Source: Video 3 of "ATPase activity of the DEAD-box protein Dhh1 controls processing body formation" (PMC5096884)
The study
The authors ask how the ATPase cycle of Dhh1, a protein involved in mRNA decay and translational repression, relates to processing bodies (PBs), membrane-less cytoplasmic foci of mRNA decay factors. They use Dhh1 mutants in living yeast and purified proteins.

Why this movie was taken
It is one of a set comparing wild-type Dhh1 with Dhh1-DQAD (E195Q, which cannot hydrolyse ATP), each with cycloheximide or with solvent (DMSO) only. Here, yeast lacking their own DHH1 gene express Dhh1-DQAD-GFP from a plasmid. They were glucose starved for 30 min so that PBs could form, then given 50 µg/mL cycloheximide, which is thought to hold mRNAs on polysomes. The single grey channel is Dhh1-DQAD-GFP; bright foci are PBs. Each frame is a maximum projection of 8 planes 0.4 µm apart. Frames are 5 min apart, 25 frames, about 2 h; played at 5 fps. No clock or scale bar is visible in the frames supplied.

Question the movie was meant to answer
What happens over time to the Dhh1-DQAD-GFP foci under cycloheximide, in number and brightness, and on what timescale?

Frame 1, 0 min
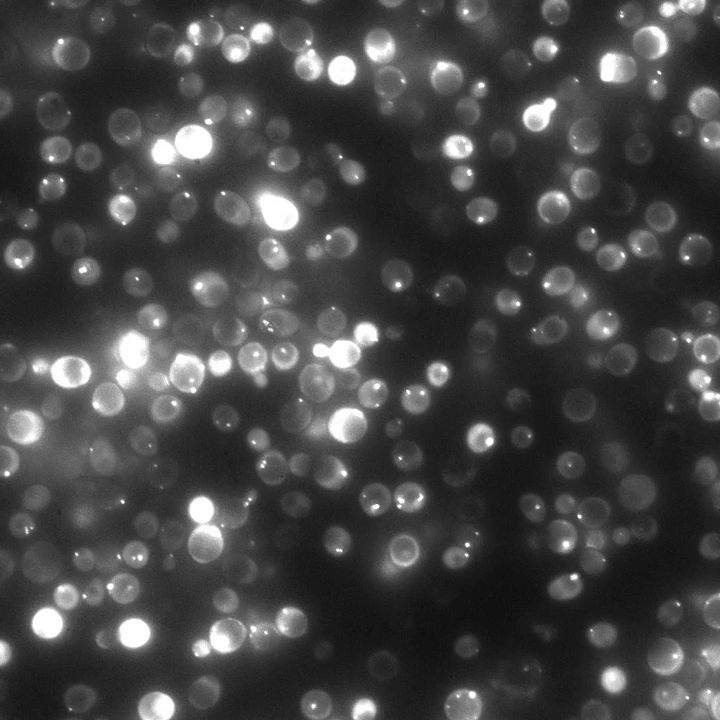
These budding yeast have gathered Dhh1-DQAD-GFP into processing bodies after 30 min without glucose: many cells carry one to a few bright foci above a dimmer, diffuse cytoplasmic pool. Many foci sit near the cell edge, where a large, dim interior, probably the vacuole, leaves only a thin rim of cytoplasm.

From other work, starvation shuts down translation initiation, ribosomes run off, and the released mRNAs assemble with Dhh1, Pat1, and the decapping and decay factors. Dhh1 binds RNA in its ATP-bound state; ATP hydrolysis, stimulated by Not1, lets it release the RNA and return to the soluble pool. DQAD binds ATP but cannot hydrolyse it, so it should stay clamped on RNA. Cycloheximide freezes elongating ribosomes on mRNA, cutting off the supply of free transcripts. The test is therefore whether existing bodies disassemble when new RNA stops arriving, or persist because Dhh1 cannot let go.

Total signal varies widely between cells, probably reflecting plasmid copy number, with some very bright cells perhaps dying. In the brightest, saturation hides any foci, so moderately expressing cells are the most informative. This frame sets the starting point; it cannot yet show whether the foci are stable or exchanging molecules.

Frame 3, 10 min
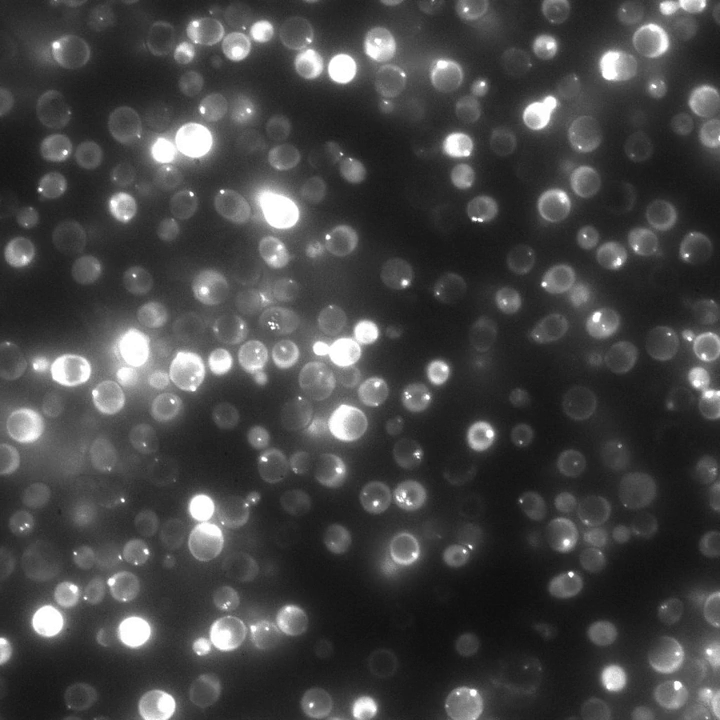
Most processing bodies survive the first ten minutes of cycloheximide, so stopping the flow of ribosome-free mRNA has not quickly dissolved them. Cells still hold compact Dhh1-DQAD-GFP foci at the periphery, and one elongated cell keeps a cluster whose members rearrange, so the bodies move within the cytoplasm while staying condensed.

Loss is limited and uneven. Foci are largely retained at 5 min, but by 10 min a few cells have lost or dimmed theirs, including one that had carried a bright pair. Some of this may be real disassembly. Equally, the projection covers only about 3 µm, less than a typical yeast cell's depth, so a moving body can leave the imaged volume.

Persistence fits DQAD staying clamped on RNA already in the bodies, with little release back to the soluble pool. That remains an inference: the drug may also need minutes to act, and only the wild-type comparison can assign the stability to blocked hydrolysis.

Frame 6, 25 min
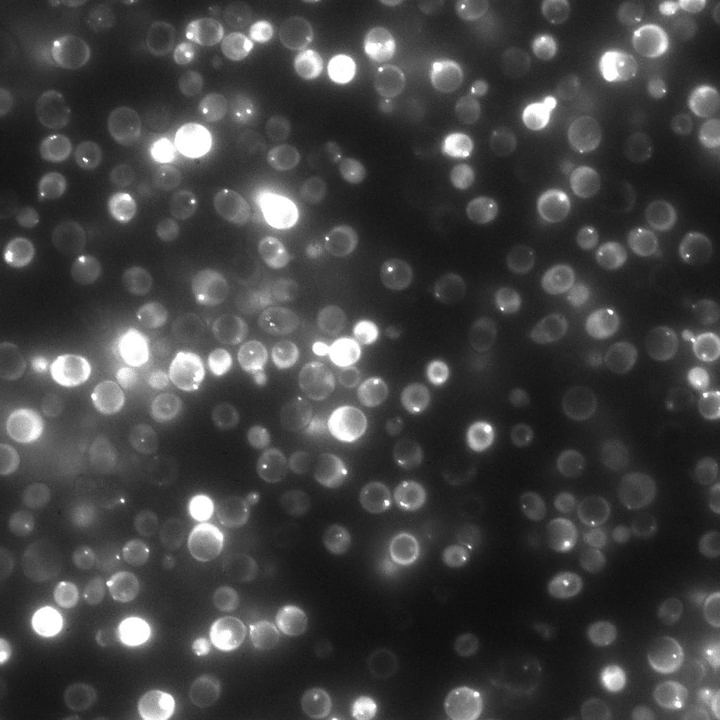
Most processing bodies outlast 25 min of cycloheximide, but the population is already shrinking unevenly: distinct bodies are about 15% fewer than at 10 min, and the brightest about a quarter fewer. Single bodies can remain compact and bright even as they travel: in one moderately expressing cell near the middle of the field, a focus crosses from one side to the other between 10 and 20 min without obvious dimming.

Cells that show clusters of spots change more. The elongated cell's cluster draws together by 15 min, then shows fewer spots at 20 and 25 min, and several other clustered cells also show fewer. Fusion into fewer bodies, partial disassembly or movement out of the imaged depth could each contribute. Some clusters may also be one moving body caught at several positions during the z-stack. A few cells show a clearer focus now than at 10 min, which fits bodies moving into the imaged volume, though new assembly is possible.

The steady start of the decline suggests that the drug is acting, so survival of most bodies is unlikely to mean only a slow drug. Slow RNA release by DQAD probably holds these bodies together, but these frames do not measure exchange.

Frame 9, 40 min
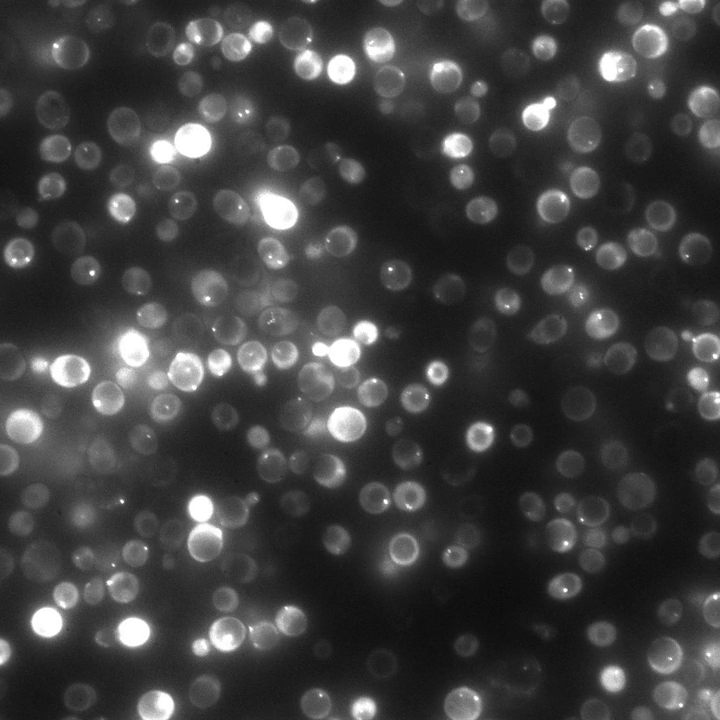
Processing bodies still persist in many cells at 40 min of cycloheximide, while the population keeps thinning: distinct bodies are about 14% fewer than at 25 min, and the brightest about a fifth to a quarter fewer. Individual comings and goings still include movement. The elongated cell's cluster is strong at 30 min, almost gone at 35 min and back as several small spots at 40 min. Its near-disappearance at 35 min is more simply explained by movement through the imaged depth than by dissolution and reassembly. The returning spots stand out only about half as strongly as at 30 min, however, so partial loss or imperfect return into depth remains possible.

Compact bodies stay bright in several moderately expressing cells even as they change position, including the one whose focus had crossed the cell earlier. The small cell at the upper left of the central group likewise keeps a bright body that moves around it in every frame.

The process is therefore a slow net loss spread unevenly across cells, without synchronous collapse. This fits Dhh1-DQAD retaining RNA in condensed bodies, probably because it cannot complete the hydrolysis-dependent release step, with some bodies still losing material.

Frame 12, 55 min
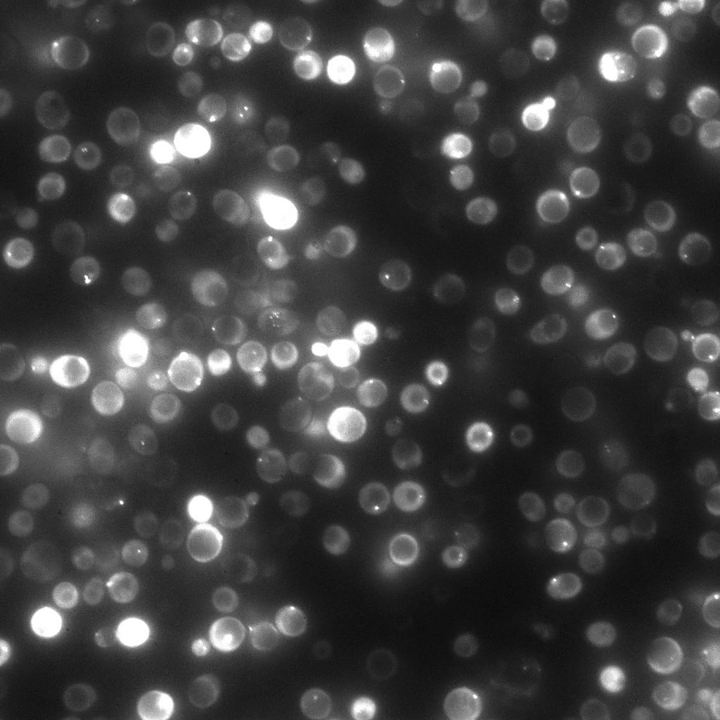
Processing bodies persist in many cells at 55 min, so Dhh1-DQAD still holds condensates together nearly an hour into cycloheximide, though distinct bodies are about a fifth fewer than at 40 min and the brightest nearly 30% fewer. In the small cell at the upper left of the central group, a body fades from view at 45-50 min and returns at 55 min as a bright, irregular focus. Recovery that strong suggests a surviving body re-entering the imaged depth. Its lobed shape may be one body caught at several positions during the z-stack.

Other cells lose foci for longer: one moderately bright cell keeps a peripheral body at nearly constant brightness through 45 min, then lacks it at both 50 and 55 min. A loss that abrupt, without shrinking first, looks more like a body leaving the imaged depth than gradual disassembly, although rapid dissolution between frames cannot be excluded. Bleaching cannot explain it, because the cell's diffuse signal does not fall. By contrast, a cell in the lower left group loses its body's prominence by about a third between 40 and 55 min while the focus stays visible, which is better evidence for slow shrinkage. Such unsynchronised attrition fits impaired RNA release by DQAD, with some escape still possible.

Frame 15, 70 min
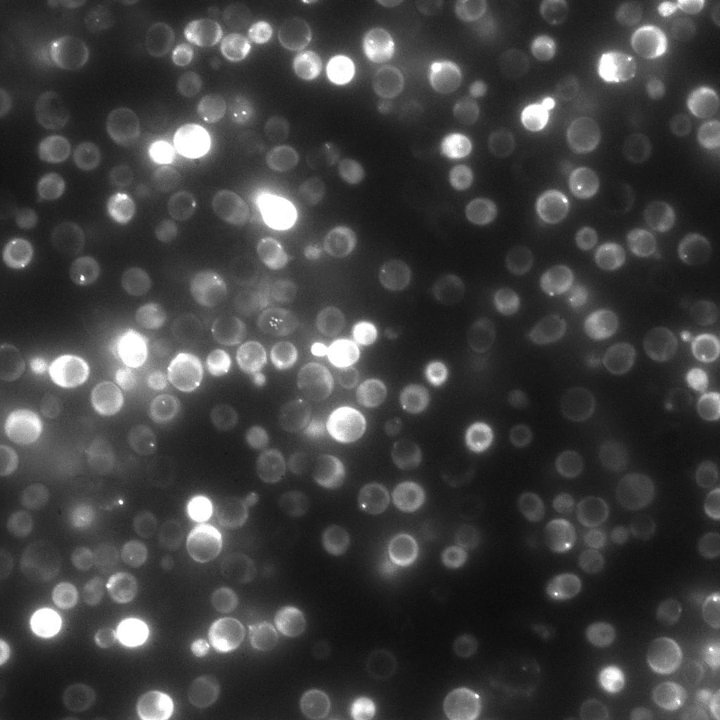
Dhh1-DQAD-GFP still supports compact processing bodies at 70 min, but the population keeps thinning: distinct bodies are about 14% fewer than at 55 min, and the brightest nearly 30% fewer. Several cells on the right side of the field dim or lose peripheral foci present at 55 min. In the lower left group, one cell keeps a bright edge body through 60 min but lacks it at both 65 and 70 min. The cell near the middle whose focus had crossed it earlier now shows the process directly: its body stays visible in every frame while becoming a small, faint spot by 70 min.

Surviving bodies can stay bright as they move: one dim cell's focus shifts from the interior to the edge, and the elongated cell again shows a clear cluster after a blurred one at 55 min. A small cell's focus brightens at 65 min and is gone at 70 min, so a single disappearance still cannot be read as disassembly.

The staggered loss argues against a sudden collapse. It probably combines movement in and out of depth with slow shrinkage, as some RNA decays or DQAD eventually dissociates without hydrolysis. Bleaching is an unlikely cause over this interval, because total fluorescence barely changes. No matching rise in the diffuse pool is evident, but a small body would release too little to see.

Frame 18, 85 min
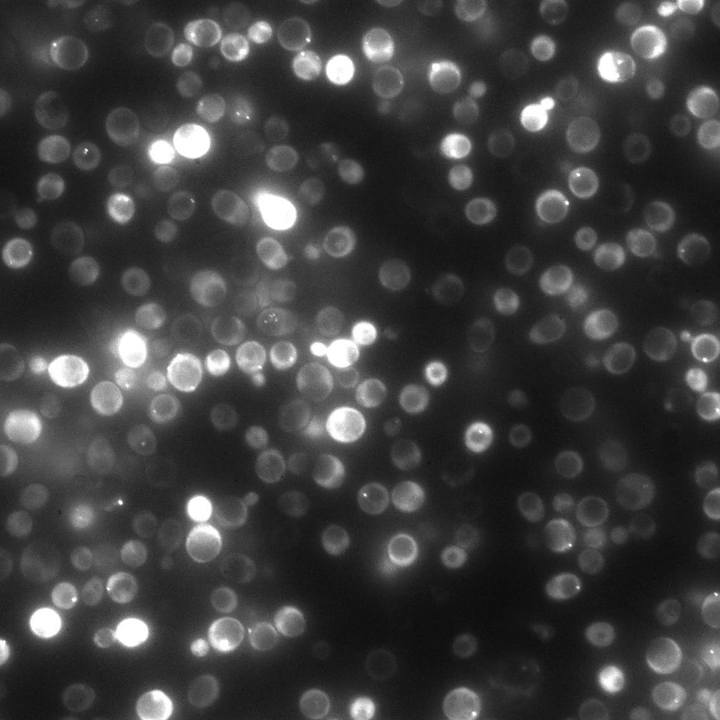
Dhh1-DQAD-GFP keeps a reduced set of processing bodies condensed and mobile at 85 min of cycloheximide, but net loss continues: distinct bodies are nearly a fifth fewer than at 70 min, and the brightest over a third fewer. A moderately expressing cell just below the centre of the field shows persistence with movement: its focus moves from one edge to the opposite side between 70 and 75 min, then lies slightly inside the rim at 85 min, still compact but less prominent. The elongated cell keeps its cluster in every frame while its spots rearrange.

Individual losses and gains are mixed. A cell in the left group has a bright body at 70 min, a smaller one at its edge at 75 min, and none at 80 or clearly at 85 min, which could be shrinkage or drift out of depth. A small cell in the upper left lacks a clear focus at 70 min but shows a faint one at 80 min and a bright one at 85 min. Re-entry into the imaged depth is the simplest explanation, since cycloheximide should limit new RNA supply, but late assembly is not excluded. Re-entry and exit should roughly balance, so the overall fall probably reflects bodies losing material. Survival of the remainder is what slow RNA release by DQAD would predict.

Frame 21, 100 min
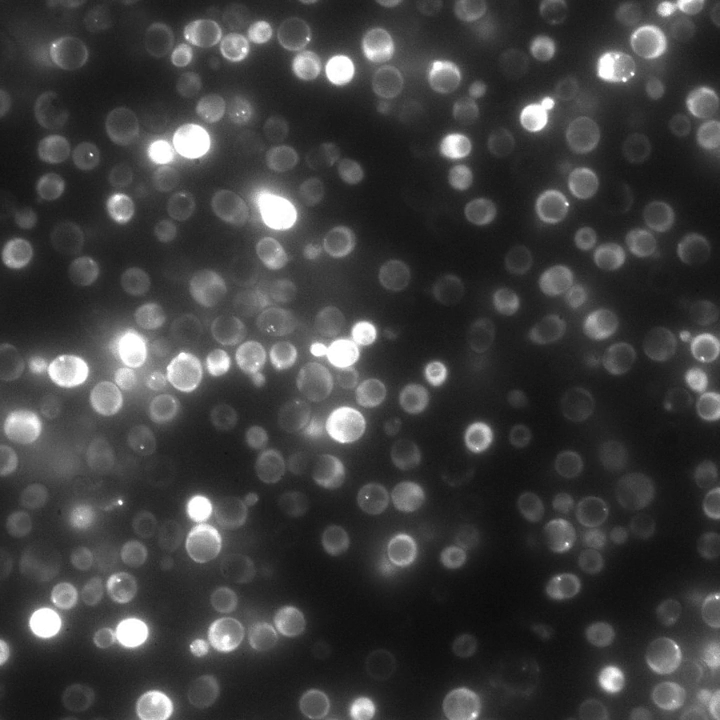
Dhh1-DQAD-GFP still holds compact processing bodies together at 100 min, and this interval shows mostly movement, with little clear net loss. The focus in the moderately expressing cell just below the centre of the field stays visible in every frame while shifting only slightly. A dim cell to its left likewise keeps a small focus that wanders around the lower cytoplasm. In the lower left group, a cell's body leaves the rim and lies further inside by 100 min. These continuously visible bodies are stronger evidence for persistence than foci that vanish and return.

Elsewhere, gains and losses are mixed: one ring-shaped cell shows an edge focus only at 90 min, the elongated cell's cluster blurs at 95 min and returns as fewer spots, and two cells on the right no longer show their 85 min foci. Movement through the imaged depth could explain much of this, though slow disassembly in some cells remains possible. The durable bodies fit slow RNA release by DQAD, but persistence alone cannot show whether individual Dhh1 molecules exchange.

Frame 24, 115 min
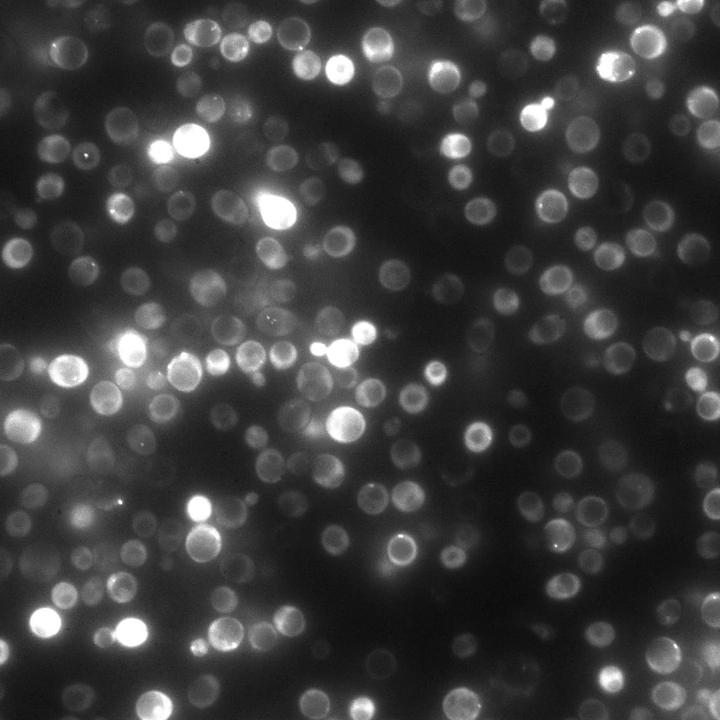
Dhh1-DQAD-GFP still keeps some processing bodies condensed after almost two hours of cycloheximide, and this interval brings movement with a small further loss. The dim cell left of centre carries its small focus through every frame, no dimmer overall, and the small upper-left cell again has a bright one after fading at 105 min. A body in the lower left group returns from the interior to the rim at 105 min and then shifts along a bright patch of cytoplasm, lying a little inside the rim at 115 min, so its earlier inward shift was not a step toward disassembly. Elsewhere the picture is mixed: one cell at lower right loses its clear focus, another there keeps a focus that becomes smaller and weaker, while a ring-shaped cell below centre shows one from 105 min.

Because cycloheximide also blocks protein synthesis, the surviving bodies must be maintained mostly by Dhh1-DQAD made earlier. Across the movie so far, distinct bodies fall by about two thirds and the brightest by over four fifths, so most survivors are small or faint, with only a few still bright. This is slow, uneven shrinkage and loss over tens of minutes. It fits RNA clamping by DQAD that delays disassembly without preventing it.

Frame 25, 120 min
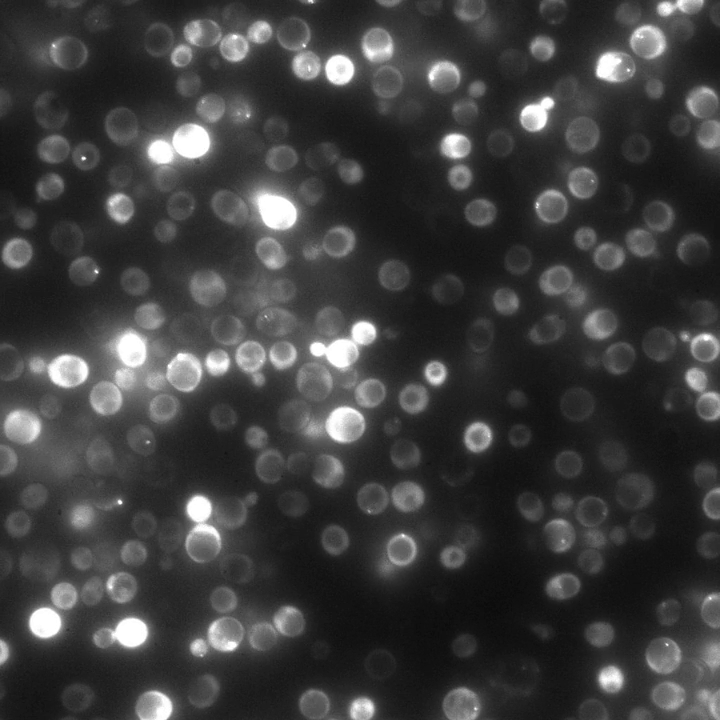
Dhh1-DQAD-GFP still holds some processing bodies together at two hours of cycloheximide, and this last interval shows movement with no clear net loss. The dim cell left of centre and the small upper-left cell keep their compact foci, each slightly displaced, the lower left body lies near the rim, and the ring-shaped cell below centre keeps its rim focus. A cell in the left group now shows a bright edge focus that was faint at 115 min. Conversely, a lower right cell's focus, which has been getting smaller for a long time, becomes dim and blurred. Five minutes is short for assembly, so the sudden brightening probably reflects passage through the imaged depth, whereas the fading of a body that was already shrinking may be its last stage of disassembly or a slight defocus.

The movie's answer is slow, staggered attrition without a collapse: distinct bodies fall to roughly a third of the starting number, half being gone by about an hour, and most survivors are fainter. From other work, cycloheximide dissolves yeast processing bodies and Dhh1-DQAD inhibits this (PMC6366900). The slow loss here therefore fits DQAD impairing RNA release, but it also shows that these bodies are not permanent.

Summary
Processing bodies form when starvation frees mRNA from ribosomes and Dhh1, with its partners, condenses on it. From other work, ATP-bound Dhh1 holds RNA and Not1-stimulated hydrolysis lets it go, so Dhh1-DQAD should release RNA slowly. Cycloheximide traps mRNA on polysomes and starves the bodies of new RNA (PMC6366900).

At 0 min many cells carry one to several bright Dhh1-DQAD-GFP bodies. Distinct bodies fall by about a quarter by 25 min, by just over half by 70 min, and to about a third of the starting number by 100-120 min. Brightness falls further: the brightest class is halved by 35-40 min and is only about 15% of its starting number at 120 min. Bodies that remain in view show this directly: one at lower right stays at nearly the same place while shrinking to about a quarter of its initial light. Others, such as the wandering focus in the dim cell left of centre, hardly dim.

The loss is staggered between cells, with no synchronous collapse, and slows after about 85 min. Movement in and out of the imaged depth adds flicker. Cells show no obvious growth, as expected in starvation with protein synthesis blocked.

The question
Visible Dhh1-DQAD-GFP bodies decline gradually in number and brightness under cycloheximide. About half the distinct bodies are gone by one hour, and a mostly faint subset persists at two hours.

The companion movies supply the comparison. With wild-type Dhh1, cycloheximide removes about half the distinct bodies and nearly three quarters of the brightest by 25 min, with almost no bright ones left at 70 min. With solvent only, DQAD bodies stay nearly constant in number and brightness for two hours, as do wild-type bodies. The DQAD decline is therefore a response to cycloheximide, with little contribution from bleaching or bodies drifting out of depth, and it runs roughly two to three times slower than in wild type. This supports hydrolysis speeding disassembly, but one field per condition gives no spread, and RNA release itself is not imaged. The remaining loss could come from RNA decay or from DQAD dissociating without hydrolysis.

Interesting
1. The elongated cell shows a chain or cluster of small spots throughout the movie, usually no more than seven or eight, close to the number of planes in the z-stack. They may be one or a few mobile bodies recorded at a new position in each plane, or several bodies that resist fusion. Confidence in repeated recording is moderate; fast single-plane imaging would decide.

2. A cell in the left group has a bright focus that vanishes at 10 min, returns at 15 min, vanishes at 45-50 min, returns at full strength at 55 min, and reappears at 90 and 120 min after further gaps. Return at nearly unchanged brightness favours one long-lived body crossing the imaged depth over repeated assembly. Confidence is moderate to high; full-depth imaging would test it.

3. A very dim cell in the lower left holds a bright focus at nearly the same place throughout, with little diffuse signal and no dimming, while bodies elsewhere shrink. It may be a solid-like aggregate or lie in a dying cell. Its constancy also argues that focus drift and bleaching did not cause the losses elsewhere. Confidence that it is long-lived is high, but its nature is uncertain; a viability dye, a second body marker such as Dcp2 and photobleaching would help.

